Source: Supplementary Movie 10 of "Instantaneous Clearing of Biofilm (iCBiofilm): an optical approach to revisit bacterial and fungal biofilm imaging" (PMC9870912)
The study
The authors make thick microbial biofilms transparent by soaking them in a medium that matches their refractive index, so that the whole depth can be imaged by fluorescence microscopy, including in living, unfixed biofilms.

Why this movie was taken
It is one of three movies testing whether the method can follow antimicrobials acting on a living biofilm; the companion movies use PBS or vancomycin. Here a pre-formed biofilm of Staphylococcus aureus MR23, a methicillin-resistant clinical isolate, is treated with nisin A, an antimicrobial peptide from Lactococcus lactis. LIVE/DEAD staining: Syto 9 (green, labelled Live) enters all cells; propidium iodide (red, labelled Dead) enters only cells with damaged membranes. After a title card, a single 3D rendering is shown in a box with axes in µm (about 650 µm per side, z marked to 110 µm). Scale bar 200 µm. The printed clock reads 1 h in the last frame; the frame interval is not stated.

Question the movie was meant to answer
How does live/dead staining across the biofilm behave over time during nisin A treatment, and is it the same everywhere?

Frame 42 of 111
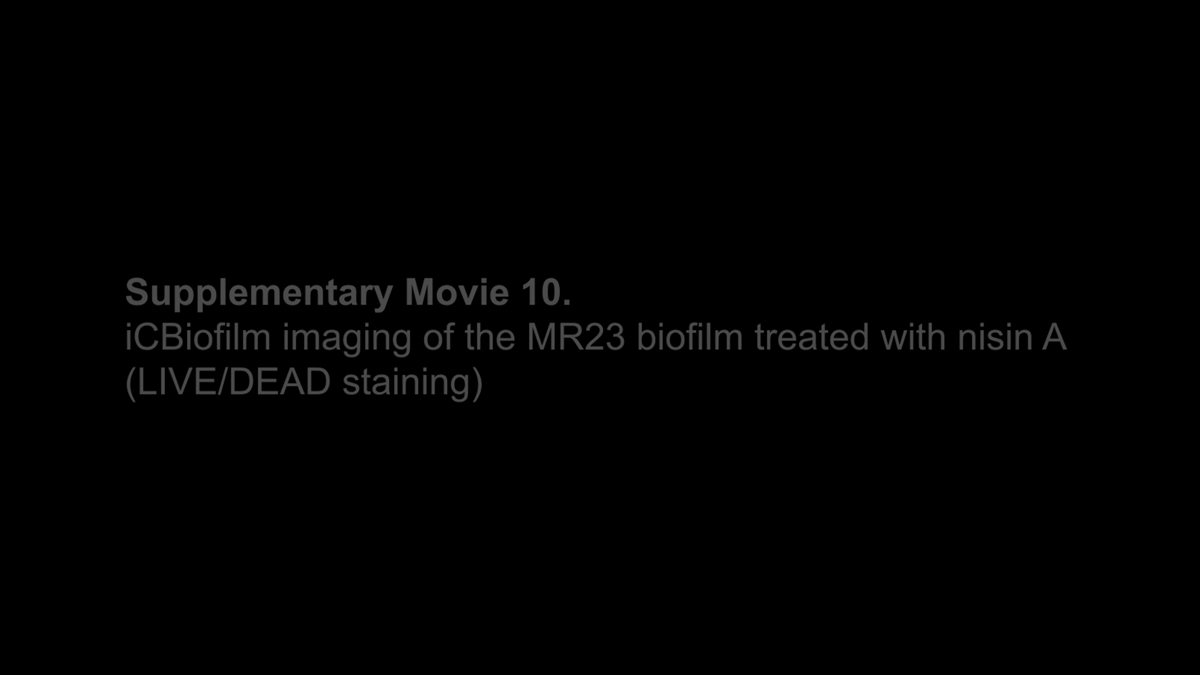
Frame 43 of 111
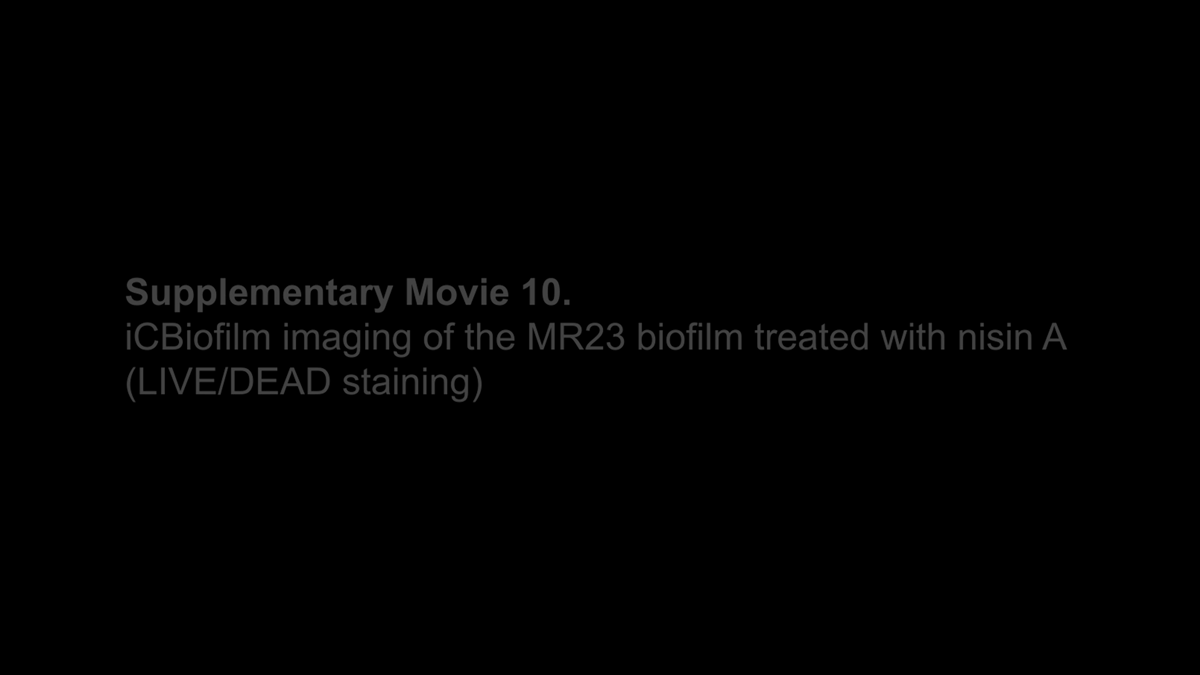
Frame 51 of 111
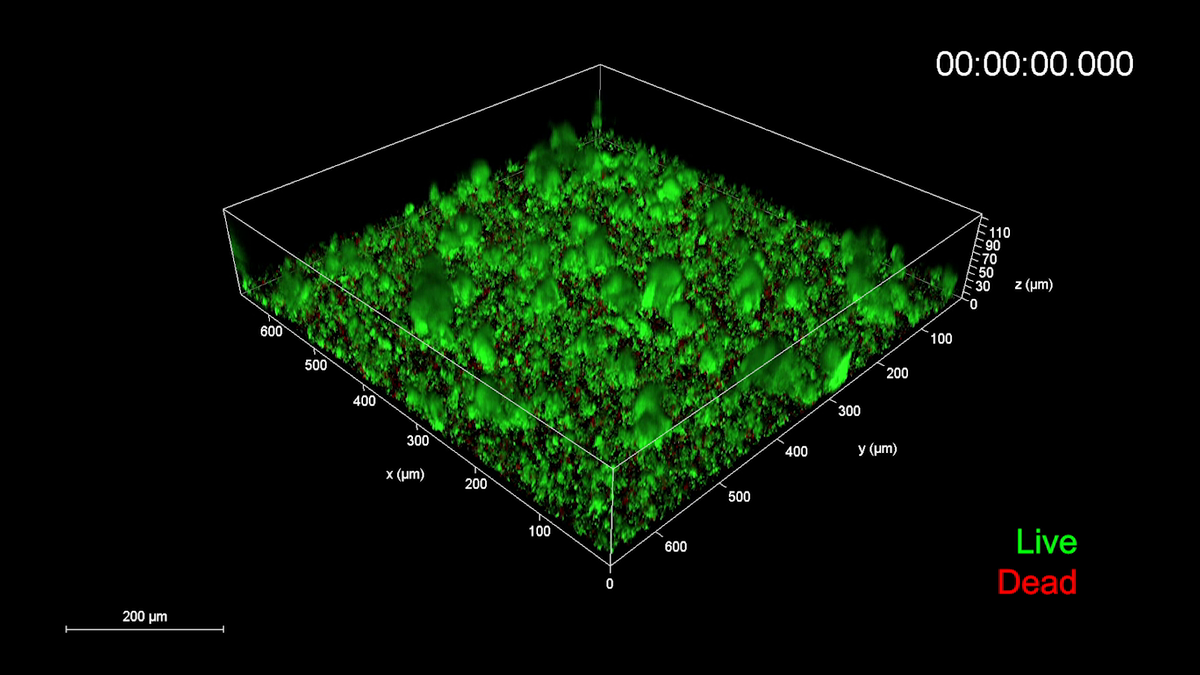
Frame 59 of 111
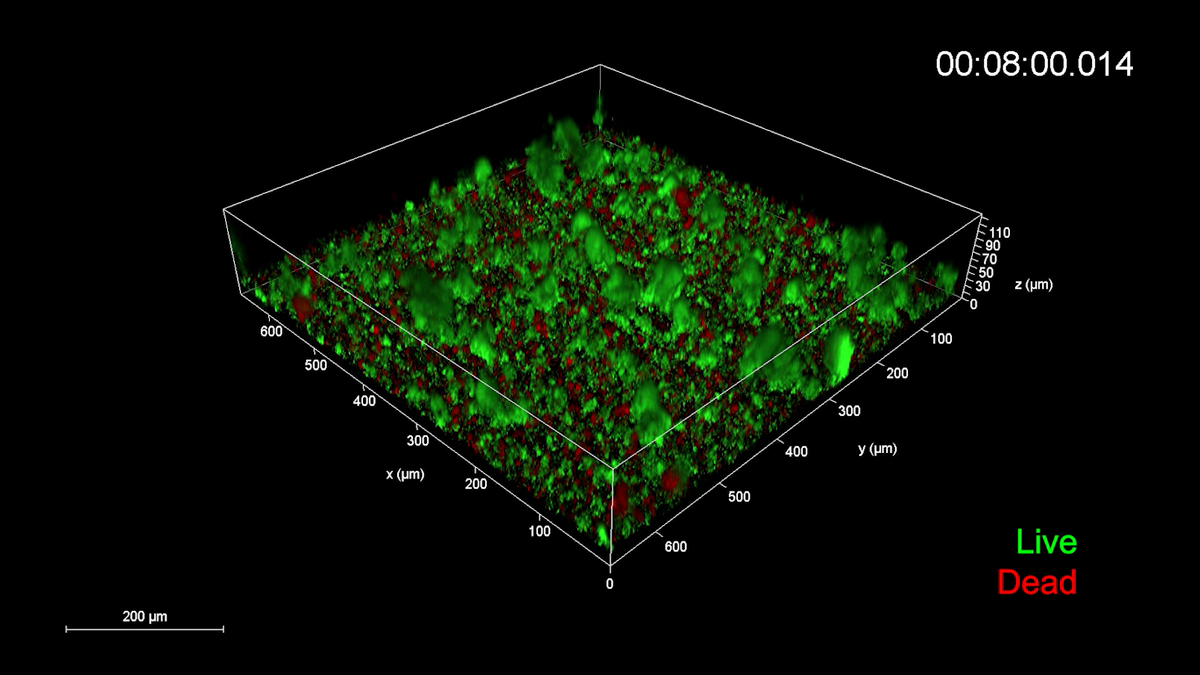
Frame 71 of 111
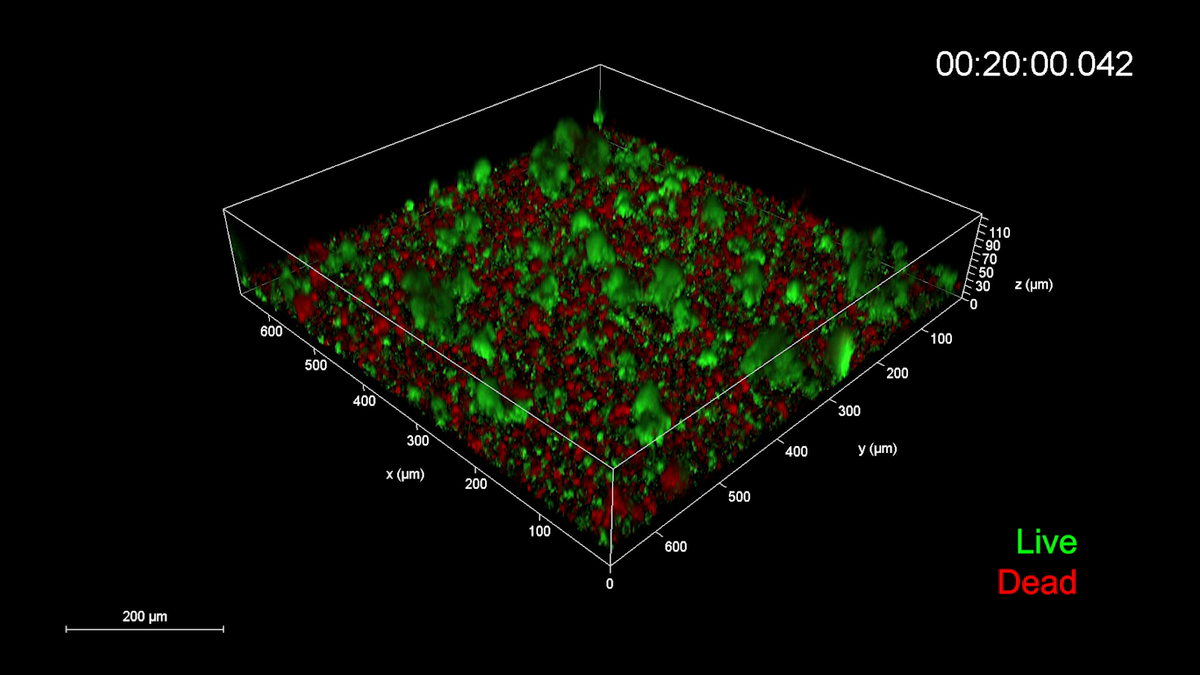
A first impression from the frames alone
A newly arrived cluster is permeabilised within minutes while anchored mounds of similar size resist. Frames show: the cluster is absent at 0 and 1 min and present by 4 min (by 3 min in the earlier note) with mixed Live and Dead signal. It is almost wholly Dead by 8–9 min and stays in place to 60 min. Mounds of comparable size nearby remain mostly Live at that time. Inference: size and packing alone do not protect. The cluster may have lost protection on detaching, with new surfaces exposed or matrix torn, or it may have drifted from a place that met more peptide. It could also be a physiologically different cluster. It works as an accidental natural experiment on why mounds resist.

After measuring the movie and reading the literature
Loose biofilm clump lands already partly dead
In a Staphylococcus aureus biofilm treated with nisin, one loose clump drops into view with a dead-stained corner already present and then loses its green live stain within minutes, but most of it gains no death stain at that time, so the movie cannot show that coming loose made it easier to kill.

What cannot be tested comes first: where the clump came from, how long it had met nisin, and how a matched loose clump behaves in PBS. Without these the movie cannot show that detachment removes protection.

The arrival is real. The lawn below the front mound carries no clump at 0, 1 and 2 min; at 3 min a cluster about 47 um wide is there. It is one event.

Its death within minutes is overstated. A red patch sits on its lower left in the first frame in which it is seen. That part gains more red afterwards, so some new uptake is likely. The right part loses most of its green in five minutes with almost no gain in red. The footprint is 27% red-dominant at 8 min and 72% at 20 min, and from about 7 min most of what is measured there is lawn.

The contrast with attached growth is real in part. The footprint kept 34% of its green from 3 to 8 min, less than all 29 bright patches compared, and was redder than 28 of 29 at 8 min.

Does that need nisin? In the vancomycin movie one clump lands at the same minute and also loses green, without gaining red. So loss of green alone does not mark killing. But this control limits my reading too: once background is removed, the nisin clump's green drops to 0.27 in one minute against 0.69 in vancomycin. The extra green in nisin also shrinks in area, 400 to 117 px in two minutes, whereas in vancomycin it dims with nearly constant area. Part of the clump may have rolled off, broken up or lysed; a single projection cannot separate these.

The event is not alone. Three red objects clearly move between frames before settling at 11-18 min, and one probably does. No red arrival is seen in PBS or vancomycin (0 of 2 movies). By then a quarter or more of the field was red-dominant, so red loose material is unsurprising at 20 times the MIC (inference).

The paper reports tolerance of raised regions, not loose clumps; Supplementary Fig. 7 has only 10-min steps. The nearest other paper opened describes floating S. aureus aggregates as tolerant like biofilm.

Seen: one arrival, red at first sight, fast green loss. Untested: cause and role of attachment. Verdict: arrival confirmed, rapid whole-clump death not confirmed, natural-experiment reading undecided. Raw stacks with red and green measured inside the clump alone would settle much of it.

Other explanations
1. Loss of protection on detaching; permeabilised on or soon after landing: 0.15. For: faster green loss than vancomycin arrival and than 29 of 29 patches; left red rises 41 to 66. Against: red on first sight; little red gain over most of it; exposure before 3 min unknown.
2. Two flocs or a breaking floc, the green one leaving: about 0.3, overlapping the best explanation. For: green and red lie side by side; the green shrinks rather than dims evenly. Against: no green re-landing at frame 55, though the site is near the box edge.
3. Green lost by lysis or dye loss without PI gain: 0.15. For: fast fall without red. Against: not separable from 2 in a projection.
4. A clump partly dead before nisin: 0.15 for the red part. For: PBS has a stable red lump at time zero. Against: nothing excludes it.
5. PI on extracellular DNA: 0.1 as contributor. For: known in staphylococcal biofilms. Against: no such gain in PBS or vancomycin movies; MR23 is listed as a protein-dependent biofilm producer.
6. Present but not rendered at time zero: under 0.03; lawn visible there in three frames.
7. Rendering or motion during the z-scan: 0.1 for the brightness at frame 54; does not explain the persistent red patch.

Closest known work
PMC9870912 (opened): same movie; mounds resist, hollows do not; no arriving clusters. Nearest other paper opened: PMC8388712 (passages): free-floating S. aureus aggregates described as biofilm-like in tolerance; differs in synovial fluid, vancomycin for 24 h, no nisin and no single-floc time course. PMC6482146 (passages): PI/SYTO 9 caveats in adherent bacteria; no flocs. Not opened, abstract openings only: PMC7283504 (nisin rapidly depolarises and kills S. aureus), PMC3221681 (non-attached Pseudomonas aggregates resemble biofilm), PMC7164621 (synovial-fluid aggregates). Left as new: only a minute-scale anecdote of one partly red floc and 3-4 moving red objects in one nisin movie. Searches cover open titles and abstracts; the paper's ref. 32 was not found there.

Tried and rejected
My first reading, that the vancomycin arrival fades on nearly the same curve, used raw peaks; background subtraction showed the nisin loss is faster, so I withdrew it. My statement that the cluster's red fraction lay inside the patch range rested on one patch contaminated by another red object; withdrawn. Symmetric search (step >20, area >=200 px, frame 54 on): nisin 8 green and 11 red steps, PBS 0, vancomycin 1 green. On inspection of the traces, only the target is a green arrival among the 8; four are green returning after a red object moved or settled, and the rest are mounds or lawn brightening or recovering. Detection is weaker for green on green lawn, so '0 other green arrivals' is not firm. (846,338) at frame 59 is a mound present at time zero, not a surviving arrival. Red in vancomycin: one step of 13.6, with the green arrival, consistent with bleed-through. A check failed on an import.

